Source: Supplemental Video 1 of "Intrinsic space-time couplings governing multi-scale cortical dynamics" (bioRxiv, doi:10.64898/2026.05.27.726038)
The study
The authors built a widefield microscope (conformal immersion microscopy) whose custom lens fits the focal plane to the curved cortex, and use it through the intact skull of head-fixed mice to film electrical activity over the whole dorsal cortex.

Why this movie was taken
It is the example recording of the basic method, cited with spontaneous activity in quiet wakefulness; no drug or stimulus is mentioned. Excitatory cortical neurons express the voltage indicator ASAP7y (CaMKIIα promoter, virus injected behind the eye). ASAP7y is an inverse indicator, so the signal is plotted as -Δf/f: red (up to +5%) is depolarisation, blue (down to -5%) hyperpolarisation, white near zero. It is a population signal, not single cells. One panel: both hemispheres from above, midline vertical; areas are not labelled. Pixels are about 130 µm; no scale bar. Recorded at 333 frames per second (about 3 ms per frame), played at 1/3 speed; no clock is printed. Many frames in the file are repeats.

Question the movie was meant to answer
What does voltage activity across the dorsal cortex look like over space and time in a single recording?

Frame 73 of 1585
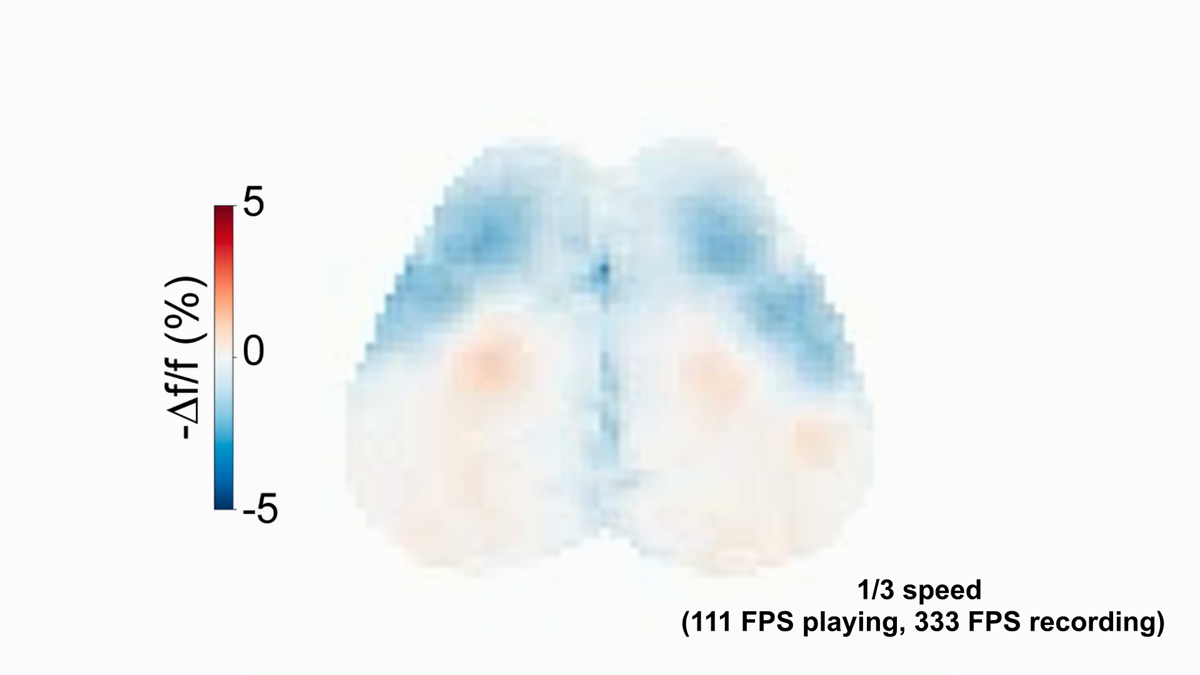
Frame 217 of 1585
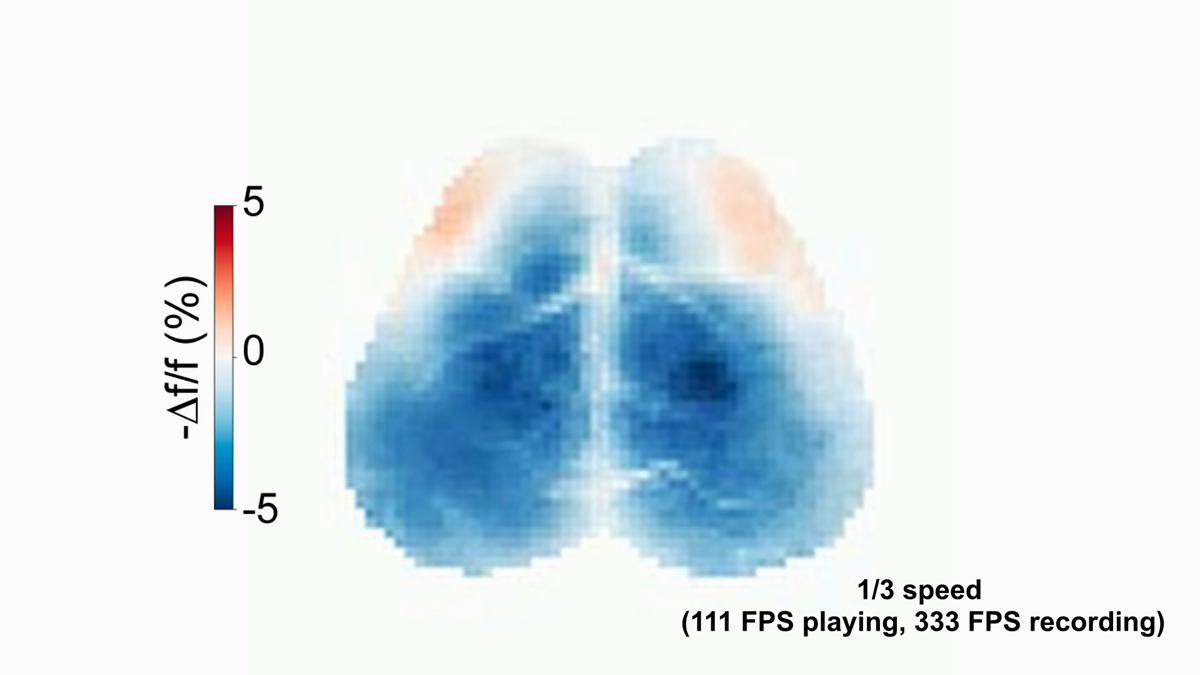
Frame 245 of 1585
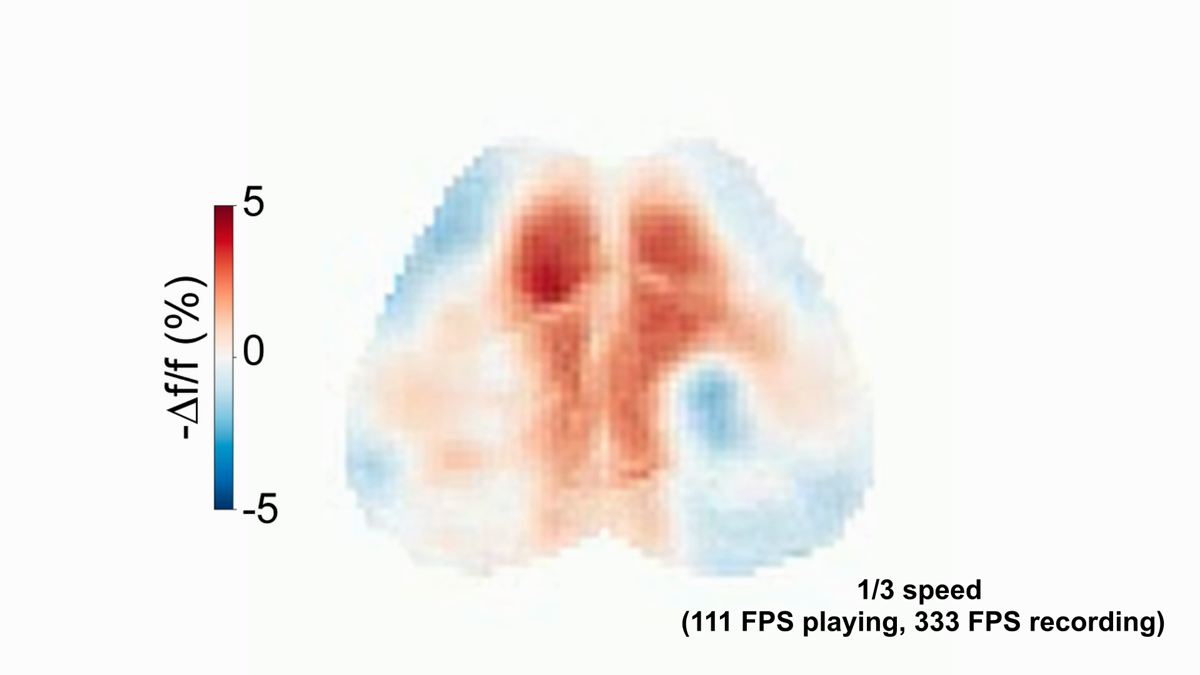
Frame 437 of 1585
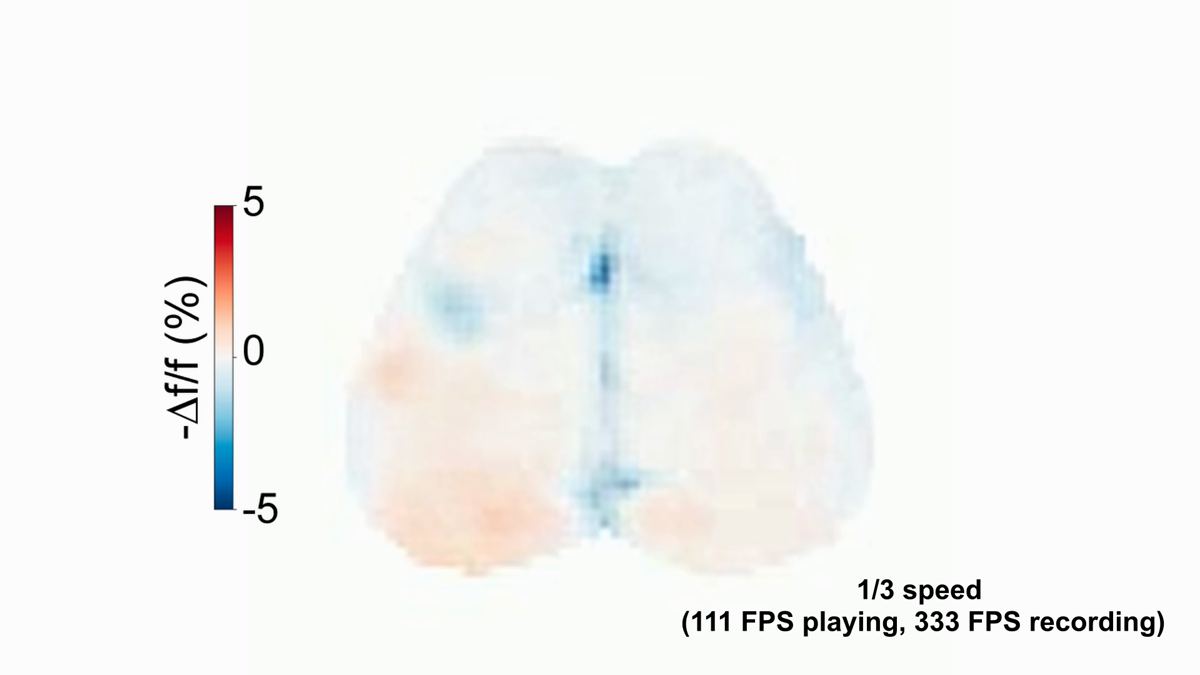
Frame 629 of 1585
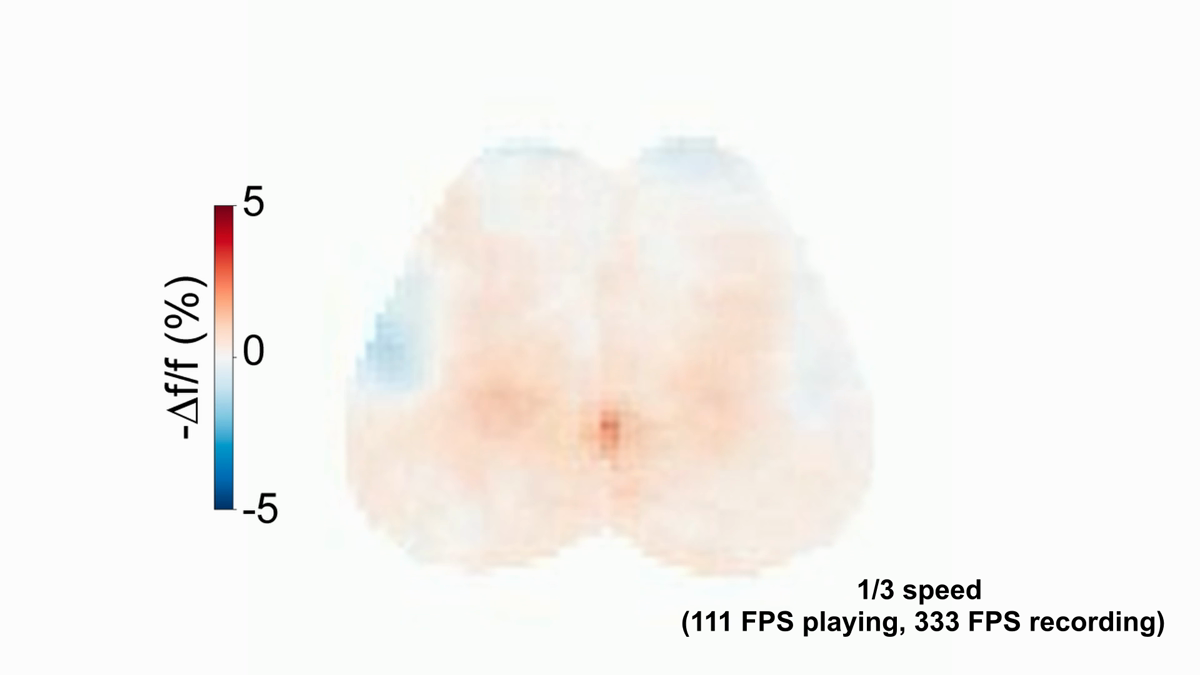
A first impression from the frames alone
A lopsided voltage pattern returns almost unchanged many seconds later, including its one-sided detail. Frames show: at 73 the cortex has hyperpolarised frontolateral areas, two depolarised limb or trunk patches, and a small depolarised posterolateral patch clear only in hemisphere A. At 1453 the same combination recurs, and the small patch is at nearly the same site in the same hemisphere. The surroundings differ: medial posterior cortex is near baseline at 73 and about -2% at 1453. Inference: the recording may revisit discrete network states, and a stable one-sided wiring or input bias may be part of one of them. The notes described the two frames separately and did not link them.

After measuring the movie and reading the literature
Lopsided voltage pattern does not truly return
Two moments in a mouse cortex voltage movie look alike down to a small one-sided spot, but the whole maps match no better than shuffled data predict, and two chance sightings are too few to show a lasting left-right bias.

Two tests the claim needs cannot be run here: matching against every original frame, and clustering of states across sessions and mice. Those that can be run mostly go against it.

Seen: frames 73 and 1453 both have hyperpolarised frontolateral cortex, two depolarised medial patches and a small posterolateral spot on the image-right only, about three grid cells apart and well above local variation.

The pattern is not 'almost unchanged'. The two maps correlate at 0.53; 81 of 484 distant frames resemble frame 73 better than 1453 does, and swapping hemispheres lowers the match only to 0.48. Frames matching 73 at r>0.5 number 87, against 88 (78-101) in phase-randomised surrogates; for 1453, 45 against 47 (37-57), and fewer than surrogates at r>0.6. So the stated refutation, matches no commoner than in surrogates, holds in this movie.

The second refutation, mirror versions equally common, is met only in part. Whole-map flipped matches are nearly as many (82 and 38). For the full conjunction, 2 of 55 suitable frames carry the spot right-only and 0 left-only at the site; two hits are expected by chance often enough (P=0.17). In Videos 3 and 4, 150 suitable frames gave 9 right-only and 8 left-only. Against my reading, one-sided frames at the exact site are 7 right and 2 left, though 8 and 8 in a slightly wider window; Video 3 alone leans right (79 v 23) while saline leans left; and template 73 exceeds surrogates under ketamine. A weak site preference in this mouse is untested rather than excluded.

The biology is familiar. Three spatial components hold 86% of variance, and left-right correlation is 0.905, so look-alike frames are expected. Around 1444-1456 a lateral spot appears right, then left, then both sides depolarise: a still catches one side of a moving sequence. Frame 73 follows a title card, so nothing precedes it.

The paper describes five bilateral elements and homotopic coupling that weakens at high frequency. Fig. 1f and Ext. Data 1 show single-trial maps with one-sided detail, including a small lateral spot stronger on the left. Earlier work reports recurring spontaneous sensory motifs and mostly bilateral ongoing activity with a one-sided component. Cause was not tested: wiring, input or uneven optics (the variance map is uneven) could each add a little. Naming limb, trunk or whisker cortex is inference, as areas are unlabelled.

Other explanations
1) Discrete recurring network state. For: the look-alike; template 73 exceeds surrogates in one of five other panels, ketamine (88 against 66-84). Against: no excess in the main movie, and fewer than surrogates for 73 in Video 3, saline, diazepam and LSD. Clustering into states over many sessions was not run: needs the original data. About 4%.
2) Stable one-sided wiring or input bias. For: 7 right v 2 left at the narrow site; left-right difference maps of 73 and 1453 have cosine 0.35 (13% of distant pairs reach it), 0.44 after removing a fixed gain map (7.5%); Video 3 gave 79 right v 23 left one-sided spot frames. Against: the narrow-site bias disappears with a window of 6 cells; saline 21 right v 38 left; conjunction 9 v 8 elsewhere. Cannot be tested properly in one short movie. About 6%.
3) Fixed optical or expression asymmetry. The SD map is visibly uneven and difference maps align at high map similarity across pairs generally. A likely contributor, but it cannot make a spot come and go between kept frames.
4) Compression, display or motion artefact. Spots of this kind also appear in the paper's still figure. About 2%.

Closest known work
Nearest: PMC7026117 (opened): spontaneous voltage-dye frames matched by correlation to forelimb, hindlimb and whisker templates, under anaesthesia and in quiet wakefulness; motifs recur and are bilateral although matching used one hemisphere. Same idea and modality class; differs in using evoked templates and a statistical threshold.
PMC6510533 (opened): widefield voltage and calcium in awake mice; ongoing activity is largely bilateral, with a measured left-right difference component. Differs in task and indicator; no focal-event catalogue.
PMC5174115 (review, opened): bilateral slow-wave voltage-dye activity and the callosum; it cites Mohajerani 2013 on spontaneous motifs (not opened).
PMC5328594 (not opened, abstract): motifs in anaesthetised and awake mice.
Left as new: nothing established; only an untested, weak site preference.

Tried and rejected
Done: template matching, flipped matching, two phase-randomised surrogates, difference-map correlation with and without gain map or spot (spot masked: cosine still 0.32, so most shared asymmetry is not the spot), spot counts by side, conjunction counts in main and other movies.
Corrected on re-check: my first side counts (38 right, 46 left frames) included many maxima sitting on the search-area border; true local maxima give 16 and 31.
Positive control: the detector finds 73 and 1453. The stricter one does not return 913, whose spot lies at the border; 1522 is likewise outside the narrow site.
Not possible here: clustering into states across sessions and mice; every original frame; time gap in seconds. Video 3 and 4 alignment is by bounding box only, and counts are frames, not independent events.

